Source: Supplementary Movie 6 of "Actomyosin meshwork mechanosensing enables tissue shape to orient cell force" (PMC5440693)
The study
The authors change tissue shape and mechanics in living Drosophila embryos, genetically and by laser cutting, and ask how this affects cell shape, the actomyosin cytoskeleton and tension while ventral cells constrict their apical surfaces during ventral furrow formation.

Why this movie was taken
It is a mechanical manipulation of a Spn27A-RNAi embryo, in which more cells around the circumference take the ventral fate. Two horizontal incisions, each 60 µm long (marked by yellow lines), are cut repeatedly with a 2-photon laser, every 30-60 s, to lower mechanical resistance along the dorsal-ventral (d-v) axis. Magenta: Gap43::mCherry, plasma membrane (single apical slice). Green: sqh::GFP, myosin II (maximum projection of apical slices). Top: ventral surface view, anterior left, posterior right; d-v runs vertically. Bottom: YZ cross-section at one position in the same embryo. White arrowheads were added by the authors to point at myosin. The printed clock runs from 0 to 11 min; no scale bar is visible in the frames supplied.

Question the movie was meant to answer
When resistance along d-v is lowered by cutting, what happens to cell shape and myosin organisation between the cuts, and to the tissue in cross-section?

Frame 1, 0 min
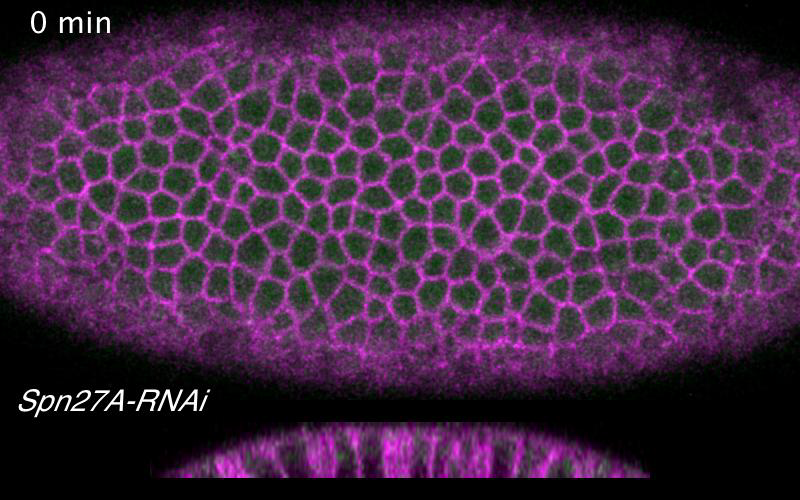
The ventral epithelium is a continuous sheet, not yet visibly contracting. In wild-type embryos, Twist and Snail direct ventral cells, through Fog and T48 signalling and Rho1, to assemble actomyosin across their apical surfaces. Myosin II pulls on adherens junctions and shrinks the apices, more along d-v than a-p [PMC7717907], probably because the lateral cells yield more easily. Cells therefore become elongated along a-p, myosin links into a-p-oriented supracellular fibres, and the sheet folds inward. Spn27A normally restrains the protease cascade that activates Toll; depleting it widens the ventral domain, so contractile cells probably have contractile neighbours where compliant lateral cells would otherwise yield. The cuts test whether restoring compliance along d-v is enough to restore directional constriction, myosin alignment and folding without changing cell fate.

Gap43 outlines closely packed polygonal apices that vary in size by about a fifth and share no long axis between the flanks. Sqh is weak and diffuse, with at most faint specks posteriorly, so no strong medioapical myosin network has assembled. In cross-section, which shows only the apical part of the cells, lateral membranes run down from a smooth convex surface with no furrow. No incision is drawn, but a faint straight a-p trace already crosses one flank (flank A), with a weaker one on the other (flank B). A first laser pass has therefore probably happened, and this is an early state rather than a proven pre-cut baseline.

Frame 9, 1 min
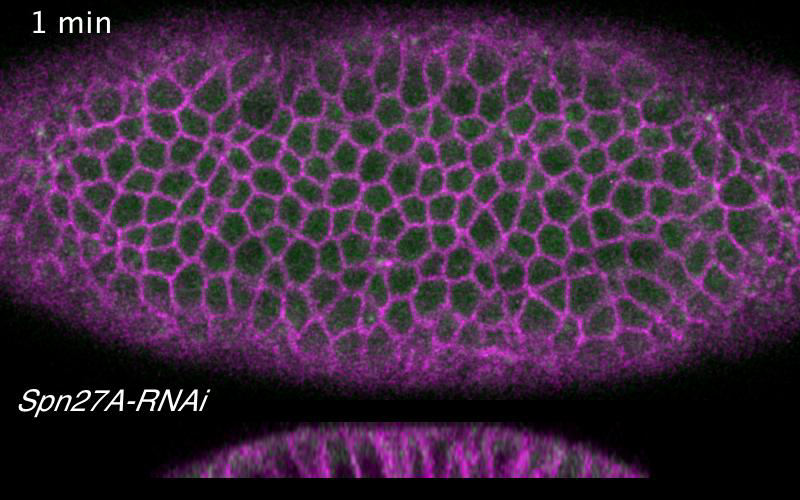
Repeated cutting is now under way while the first myosin foci assemble, so this is no longer an undisturbed tissue. Gap43 dims abruptly along both straight a-p lines within the first minute and again about 40 s later, but not in the tissue between them, as expected if each laser pass bleaches or damages the membranes it crosses. A bright Gap43-rich body appears on the flank B line, probably a product of that damage. Cells outside each line begin to draw away toward the flank, by up to about half a cell diameter outside the flank A line, while tissue anterior to the cuts hardly moves there. This suggests that the sheet was already under some d-v tension, or that contraction between the cuts is beginning to be released.

Sqh collects into foci mainly among anterior cells and among posterior cells, and remains diffuse between the cuts, with only a few faint central specks. This probably marks the start of Rho1-driven medioapical myosin recruitment, although the curved ends may bring the outermost cortex into view more readily and the laser may delay recruitment between the lines.

Most central cells keep their neighbours and shapes, and no fibres link cells. The cross-section keeps its smooth convex surface.

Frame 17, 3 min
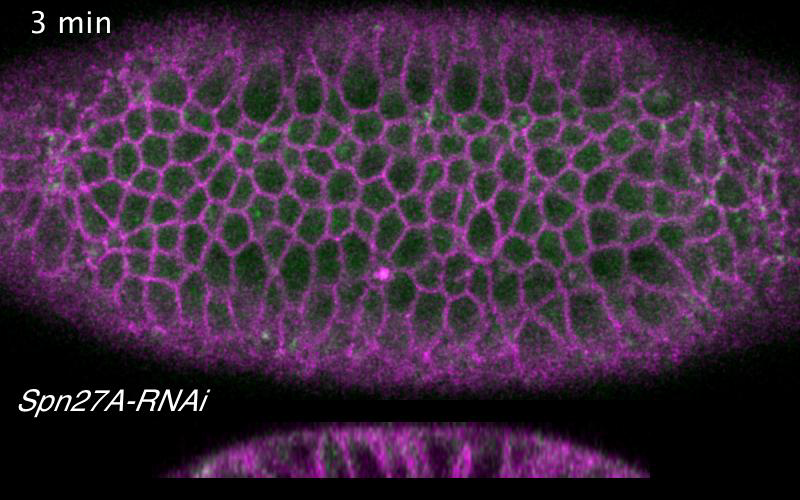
The incisions are opening mechanically, and the tissue between them is beginning to generate contractile force. Cells just outside each line have retreated by about one cell diameter, whereas those just inside have moved much less; anterior to the cuts the two sides separate far less. Gap43 along the lines keeps dimming about every 33 s, and the Gap43-rich body formed on the flank B line is carried outward with the retreating tissue. Cells in the rows at both lines enlarge and lengthen along d-v while losing Sqh, so they are probably cut or weakened cells being stretched across the relaxed zone. A single membrane slice through the curved flanks would exaggerate their length, but it would not explain the localised separation.

Sqh foci now sit inside several apices between the cuts, most in a loose a-p row just inside the flank A line. Curvature cannot explain foci in this region, so medioapical myosin is assembling here too. The foci remain isolated within cells, and most cells between the cuts stay small and nearly isotropic. Near the posterior end, cells beside persistent foci become narrower and distorted, which suggests local pulling.

The cross-section stays convex without a furrow, so this force is not yet folding the sheet.

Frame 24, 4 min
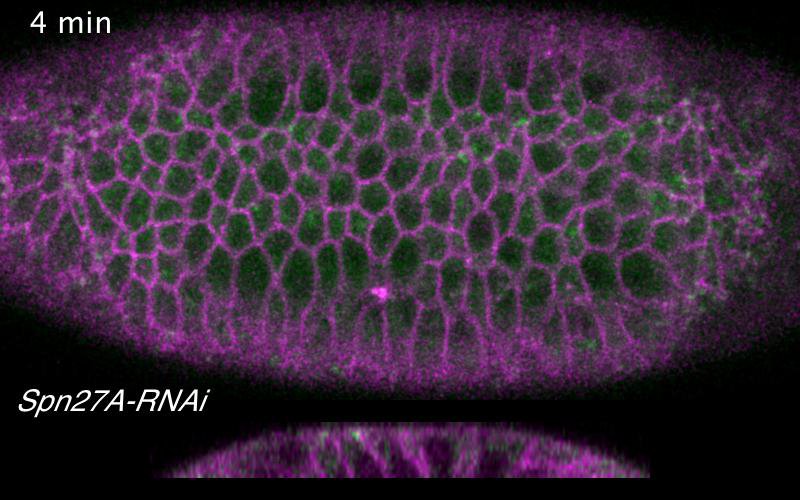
The contractile programme is spreading between the cuts, but each cell still pulls largely on its own. Sqh foci appear in more mid-trunk apices, again densest in the row just inside the flank A line. They also strengthen in a posterior cluster where several outlines become small, irregular and crumpled, which fits medioapical myosin shrinking these apices better than curvature alone, although the posterior slope blurs the outlines. Anterior to the cuts, foci are becoming at least as dense and are scattered without such a row.

The relaxed zones along both incisions keep widening: tissue outside them has now retreated by about one and a half cell diameters, and the cells spanning them are strongly d-v-stretched and poor in Sqh. Two large Sqh-poor cells beside the posterior cluster on flank B become rounder and wider. The cuts probably remove both the contractility of these rows and their resistance, so central cells pull against softer neighbours. Uneven contraction of uncut cells could add to the effect.

Cells between the cuts still lack a common a-p elongation, and foci do not join into fibres. In cross-section, Sqh now marks an apical spot to one side of the crest and some lateral membranes lean toward it, suggesting local apical pulling beneath a surface that remains convex.

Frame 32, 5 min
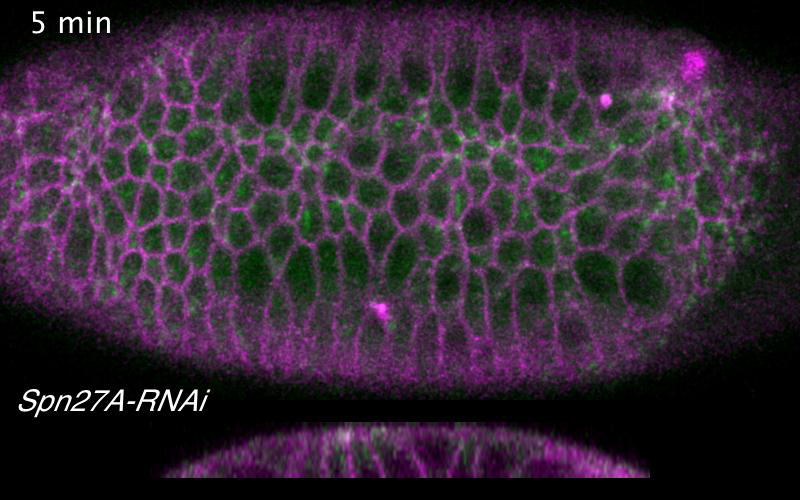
Neighbouring cells between the incisions are now contracting together in small patches, with no common direction of pull yet. Sqh strengthens in adjacent apices, especially in two groups just inside flank A's relaxed zone where several apices are small and tightly packed, while larger Sqh-poor apices lie between them. Medioapical myosin is probably concentrating faster in some cells and stretching less active neighbours; apical areas between the cuts are now about twice as variable as at the start. A few central foci look like short streaks along d-v, but they stay within single narrow cells, so they are not supracellular a-p fibres.

The cells along both incisions remain enlarged, d-v-stretched and nearly free of Sqh foci. Near the posterior end, several cells draw out obliquely along a-p, perhaps under pull from the posterior myosin cluster. At the posterior end of the flank A incision, a Sqh and Gap43 band brightens at about the cutting interval, and Gap43-rich bodies and a rounded swelling appear abruptly beside it. In another cut embryo of this study, similar blebs form at the cut ends, so laser damage is the likely cause.

The cross-section shows apical Sqh persisting under a convex surface, so local contraction still does not fold the sheet.

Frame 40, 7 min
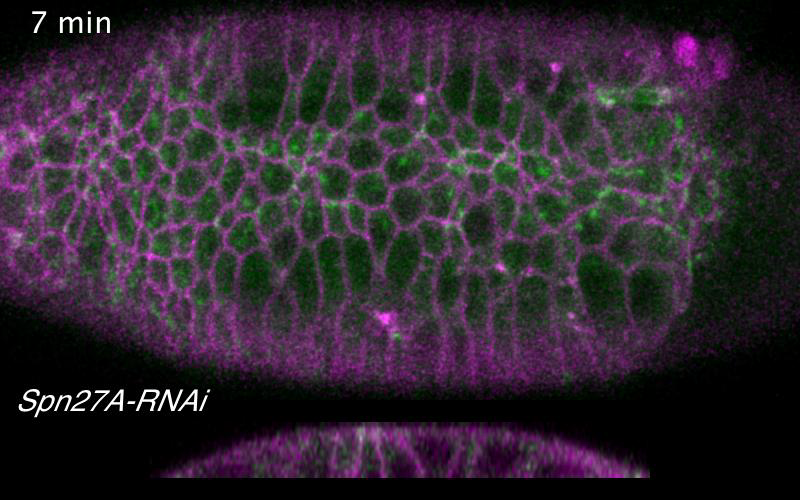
The strip between the incisions is accumulating more myosin, and its most active row is moving inward from flank A. Sqh foci in this row become brighter and more closely spaced along a-p, now nearly two and a half cell diameters inside the incision, but they still scatter across several cells and form no continuous fibre. Posterior apices between the incisions lengthen along a-p, and Sqh forms short a-p or oblique streaks, some near cell borders. Lower d-v resistance could favour this alignment; elongation had already begun by 5 min. Anterior to the cuts, foci become even denser across the whole visible width, with no line.

On the flank A incision, the band at its posterior end sharpens into a straight slit-like bar. Its Sqh-channel signal jumps at successive laser passes, fades between them, and stays in place while nearby tissue moves, so it is probably laser-induced fluorescence or scarring, rather than a wound-edge myosin cable.

At the posterior end, outlines fade and a dark region opens behind a sharpening tissue edge, as cells leave the imaged plane. An uncut Spn27A-RNAi embryo of this study also develops such a dark posterior region, so cutting need not cause it.

The cross-section stays convex despite persistent apical Sqh.

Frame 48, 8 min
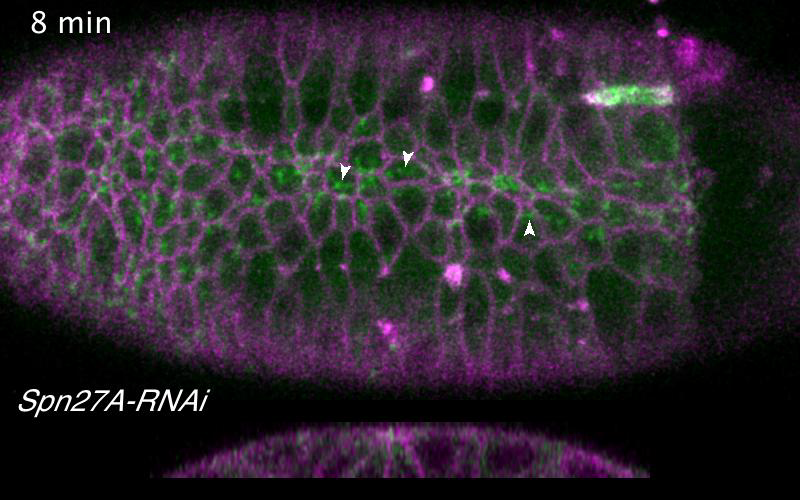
Myosin between the incisions is beginning to organise along a-p as a narrow row of cells shortens along d-v, from mid-trunk toward the posterior. Apices that were compact and rounded at 7 min flatten into a-p-elongated shapes, and their Sqh condenses into clumps and short streaks, including those at the arrowheads; the scatter of the row across d-v falls by about half within a minute. Borders between these cells line up into a nearly continuous a-p line, while cells on the flank A side stretch along d-v toward it. This fits cells constricting along the direction that now yields, with tension along a-p probably favouring alignment. Cells between the cuts show no average a-p elongation, so the response is confined to this row, and the streaks do not yet form one continuous cable.

A short Gap43-rich bar and several small bodies appear on the flank B incision line, marking fresh laser damage there. The bar on the flank A incision brightens stepwise at about 33 s intervals in both channels, so it reports laser damage rather than wound-edge myosin. The dark region behind the posterior edge is now almost empty of outlines, as tissue there has left the imaged plane.

In cross-section, the apical spot has shifted to the crest and lateral membranes converge on it, suggesting focused constriction, but the surface remains convex.

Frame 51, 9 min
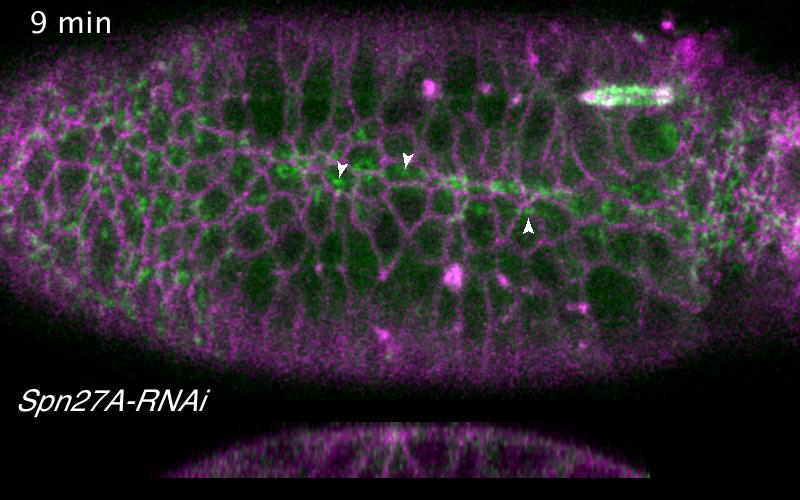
Ventral cells are linking their contractile networks more closely along a-p. From mid-trunk toward the posterior, Sqh clumps in adjoining flattened apices now join into a straighter and more nearly continuous line, with d-v-stretched cells converging on it from flank A. This probably reflects myosin coupled across junctions and held under a-p tension as cells shorten along d-v. Away from this line, mixed apical shapes and few Sqh foci persist between the cuts, whereas the uncut anterior tissue carries dense foci across its whole visible width, so alignment remains local to the tissue between the incisions.

The dark region behind the posterior edge fills within about 20 s with tiny, crumpled apices rich in Sqh and Gap43, appearing both at the pole and along the edge of the sheet. This is too fast for new assembly alone; contractile posterior tissue has probably moved forward or risen into the imaged plane.

Near the bright laser mark on the flank A incision, one large cell stays rounded while its internal Sqh brightens diffusely on one side, perhaps from local relaxation or damage. 

In cross-section, lateral membranes still converge apically beneath a convex surface, so constriction has not produced a furrow.

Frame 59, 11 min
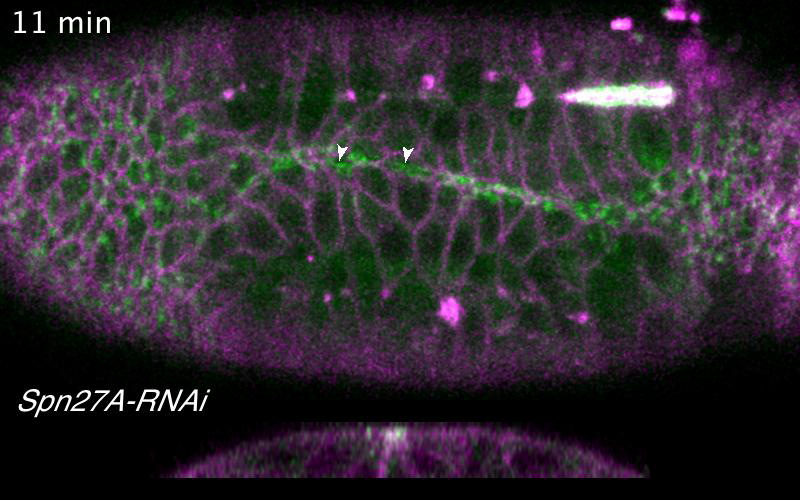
The ventral cells between the incisions have joined their contractile apices into one a-p-oriented supracellular band. Sqh clumps that were still separate at 9 min fuse into a nearly unbroken line from mid-trunk to the crumpled posterior apices, and the flattened cells along it become too narrow to outline individually. Cells on both sides, not just flank A, now stretch along d-v and fan toward the line. This suggests that constriction is drawing in tissue from both sides while tension along a-p holds the myosin straight. Sqh foci disappear from the tissue between the band and the incisions, probably because contractile cells have been gathered into the band and the cut rows have lost apical myosin. Anterior to the cuts, by contrast, small apices keep dense, separate foci across the whole visible width without a line, so ordering remains regional.

In cross-section, apical Sqh brightens and broadens at the crest above a dense stalk of converging membranes, probably wedge-shaped cells or an incipient narrow cleft. No open furrow is visible.

Gap43-rich bodies now mark both incisions, and the laser mark on flank A brightens to saturation and lengthens anteriorly. These changes fit restored d-v compliance, but damage to the cut rows narrows the contractile domain as well.

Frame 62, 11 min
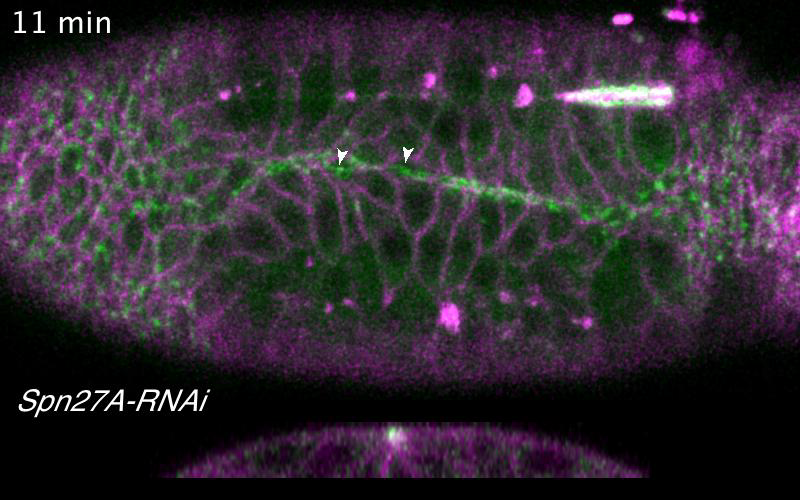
The supracellular myosin band is being held and slightly tightened rather than remodelled over this last half minute. It stays nearly unbroken, lies at the same place and keeps its straightness toward the posterior. At its anterior end it continues into an oblique streak with nearby apices drawn out toward it, so cells there are probably being recruited by pull along the band, although the streak was already present at the start of this interval. Cells on both sides hold their d-v stretch, suggesting that they are still under load. Anterior to the cuts, small apices keep dense, separate Sqh foci with no line, so the single band remains confined to the tissue between the incisions.

In cross-section, the broad apical Sqh patch condenses by about a third into a compact, brighter spot with lateral membranes converging beneath it, as expected if a few apices are narrowing further. The surface above stays convex, so alignment and local constriction still precede any open furrow.

Behind the band, the crumpled posterior apices keep the same extent and the same closely spaced d-v rows of Sqh and membrane. This probably reflects compression along a-p where posterior tissue has crowded forward, although tissue lying obliquely in the imaged plane could look the same.

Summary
Ventral cells pull with medioapical actomyosin attached to adherens junctions. How they deform depends on which neighbours yield. Spn27A depletion probably surrounds contractile cells with equally contractile ones. Laser traces on both flanks suggest that cutting had begun by 0 min, when apices were isotropic and Sqh diffuse; membranes on the lines then dim about every 33 s. By 3 to 4 min each incision has opened: tissue outside retreats by one to one and a half cell diameters, and the rows at the cuts become enlarged, d-v-stretched and Sqh-poor. Meanwhile Sqh foci gather between the cuts, mainly in a row just inside one incision. This row moves inward, its cells flatten from 8 min, and by 11 min it is one nearly continuous a-p band with stretched cells fanning toward it. In cross-section, apical Sqh shifts to the crest and condenses there above converging membranes.

The straight bright bar is the posterior end of one incision. It brightens in step with the laser and never moves with the tissue, so it reports laser damage, not a myosin cable.

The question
Partly answered. With d-v resistance lowered, a narrow row of cells shortens along d-v and joins its myosin into a supracellular a-p band (8, 9 and 11 min), although cells between the cuts show no average a-p elongation. Two comparisons favour an effect of cutting. In the same embryo, cells anterior to the cuts keep dense, separate Sqh foci across the whole visible width at 11 min, while Sqh between the cuts is confined to a strip about three cells wide. In an uncut Spn27A-RNAi embryo of this study (Supplementary Movie 1), small apices with separate foci fill a broad field at 6 to 8 min, with no single line. A second cut embryo (Supplementary Movie 7) also loses Sqh along the cuts and forms a-p fibres between them, but less neatly. In cross-section the surface stays convex, with at most an incipient cleft, so folding is not shown. The cuts also remove myosin from the cut rows, so relief of resistance and narrowing of the contractile domain are not separated.

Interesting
First, the band grows from a row that starts about one cell inside one incision and ends near the middle of the strip. It could be set by force balance between the cuts, by wound-edge myosin recruitment, or by residual Toll patterning. I am confident of its path, unsure of its cause. Moving both cuts off the midline while imaging Snail or Twist, or cutting one side only, would separate these.

Second, tissue already pulls away from the cuts in the first 1 to 3 min, when few Sqh foci are visible between them. Either the sheet is pre-tensed along d-v or weak myosin already pulls. I am moderately sure of the opening, because oblique slicing exaggerates flank shapes. Measuring initial recoil after single cuts along each axis, with a Rho1 activity sensor, would test it.

Third, the posterior tissue fades from the imaged plane between 4 and 8 min, then within about 20 s the space fills with tiny Sqh-rich apices in d-v rows. Uncut Spn27A-RNAi tissue also develops the dark posterior region, so the loss probably does not depend on cutting. The return may be posterior tissue pushing forward, or simply tissue rising into view. Light-sheet tracking of cut and uncut embryos would distinguish these.

